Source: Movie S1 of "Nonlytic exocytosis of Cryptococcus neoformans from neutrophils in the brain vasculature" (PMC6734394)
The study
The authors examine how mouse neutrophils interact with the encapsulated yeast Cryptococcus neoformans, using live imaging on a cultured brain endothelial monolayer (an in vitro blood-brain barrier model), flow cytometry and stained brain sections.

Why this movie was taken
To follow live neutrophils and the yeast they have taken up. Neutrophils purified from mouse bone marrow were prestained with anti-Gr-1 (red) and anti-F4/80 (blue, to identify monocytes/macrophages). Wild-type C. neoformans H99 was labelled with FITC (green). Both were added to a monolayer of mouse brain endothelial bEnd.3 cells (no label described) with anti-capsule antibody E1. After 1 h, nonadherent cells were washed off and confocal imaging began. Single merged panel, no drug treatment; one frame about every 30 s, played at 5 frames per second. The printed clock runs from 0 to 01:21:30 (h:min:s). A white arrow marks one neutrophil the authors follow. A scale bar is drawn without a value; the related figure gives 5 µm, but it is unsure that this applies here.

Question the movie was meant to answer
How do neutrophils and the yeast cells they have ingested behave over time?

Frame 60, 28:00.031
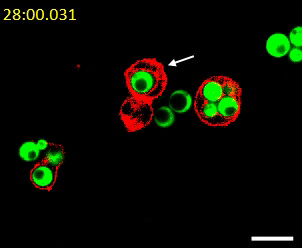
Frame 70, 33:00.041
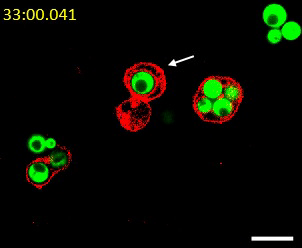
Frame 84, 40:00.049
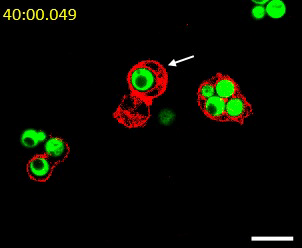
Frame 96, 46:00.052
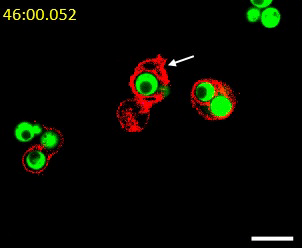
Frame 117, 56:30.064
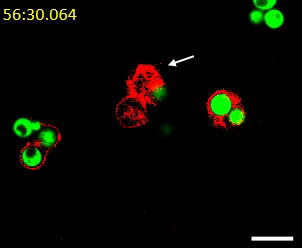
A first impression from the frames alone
An intact neutrophil expels its large yeast within one or two frame intervals. Seen: the large FITC-filled yeast is inside a Gr-1 ring at 46:00 and, per the notes, at 46:30. By 47:00-48:00 a yeast lies outside the margin and the cell holds no clear FITC. The Gr-1 outline persists and still reshapes to 1:21:30. Known: non-lytic exocytosis of cryptococci is described in macrophages. Inference: this short-lived phagocyte can also release cargo without lysing. This is the main event of the movie. The single plane leaves the exact path and the neutrophil's viability open.

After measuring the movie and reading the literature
White blood cell ejects swallowed yeast, stays whole
One mouse neutrophil that had swallowed two yeast cells pushes both out within about a minute and keeps its outline for the next half hour, which is exactly the result the paper was published to report.

One neutrophil, in one live movie, expels two yeast cells. There is no second live event to count, no death dye, no outside-only stain of the yeast and no fusion marker, so survival and membrane fusion are inferred.

The exit itself is clear. For 35 of 35 frames before it, the large yeast is ringed by Gr-1 in 92-100% of directions. At 47:00 this falls to 53%, and the same step appears at three thresholds. Free yeasts score 0-2% and yeasts inside the loaded neutrophil 89%, so the measure tells inside from outside. The yeast moves 11.5 px in that interval against a usual 0.75 px. Movement of 3.8 px had begun at 45:30-46:00. The nearby trio shows no step and no frame repeats, so a stage or focus jump does not explain it.

The first reader missed half of the event. A smaller yeast reaches the same flank first and lies free beyond the large one at 47:00-48:00. A minor doubt remains that the small one came from the loaded neutrophil, whose visible green dips in the same frames.

Afterwards the cell keeps at least its former Gr-1 signal and a closed, changing outline for about 34 min. This speaks against bursting, but weakly: Gr-1 marks the surface, and the outline changes no more than before. A z-stack of the same cell at 81 min shows a shell with no visible yeast and green bodies outside. Movie S3 is fixed tissue.

The paper reports all of this. It is the title, and Fig 1A prints these frames with both yeasts marked; the text gives 46 min, small first, large within 1 min, partners intact, about 5% of loaded neutrophils. Flow data on other cells support live-cell release, with drug effects in Fig 3. The dye-control figure shows 59.6% of neutrophils high for 7-AAD, a caution about cell health. The nearest outside paper opened describes the same kind of exit from macrophages with a phagosome marker.

What is left is small: one expelled yeast touches the flank for about 25 min without visible re-uptake, measured in 39 of 51 frames. Plain contact explains it, and I withdraw the stronger 'half-cup' description. The observation and reading stand, as the published result, so interest is low.

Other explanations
(1) Still enclosed above or below the plane: about 2%. Against: sideways exit in plane and z-stack.
(2) The neutrophil died and let the yeast go: about 5%. For: no dye; Gr-1 is a surface label and would not report leakage. Against: Gr-1 sum does not fall and the cell holds a closed outline.
(3) The yeast was only in a deep surface cup: about 3%. For: anti-capsule antibody, lasting contact. Against: enclosure 0.99 over 35 frames and an inner red ring; a cup opening above the plane is not excluded.
(4) For the small yeast only: it came from the loaded neutrophil, whose visible green drops 614 to 380 px in frames 96-98: about 10%. Against: that cell's yeasts come back at 103-104 and the small yeast can be followed at the arrowed cell's flank from frame 95.
(5) Drift or splice: under 1%.

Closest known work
PMC6734394 (opened; the source): same event, same interpretation; nothing is left as new in the expulsion itself. PMC2920849 (opened, passages): cryptococci leave macrophages with simultaneous loss of phagosomal dextran, implying fusion with the plasma membrane; different phagocyte, mechanism marked there and not here. PMC7692806 (opened, passages): review, 4-12 min in macrophages. By abstract only: PMC6746390 (neutrophil-to-macrophage conidia transfer), PMC10019626 (dendritic cells), PMC3430864 (Candida from macrophages).
Left as new: at most the lasting contact described under novel_case.

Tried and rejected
Rejected: stage or focus jump, duplicate frames; early release of the small yeast at frames 19-30 (it blurs inside the ring and returns at 31).
Measurements that went against or limited the reading: the large yeast already moved 3.8 px at 95 and 96; loaded-cell enclosure control is 0.89 and not 1.0 (5th percentile 0.67), so the score has slack, but not to 0.5; the filled-area drop at 96-97 (1501 to 904) is a hole-filling failure and is not used as volume; outline change after release is no greater than before (overlap 0.71-0.73 against 0.69) and so is weak proof of life; the empty neighbour's Gr-1 sum falls from 73k to 39k over the movie (bleaching, depth or shedding), so absolute red is not a clean integrity measure.

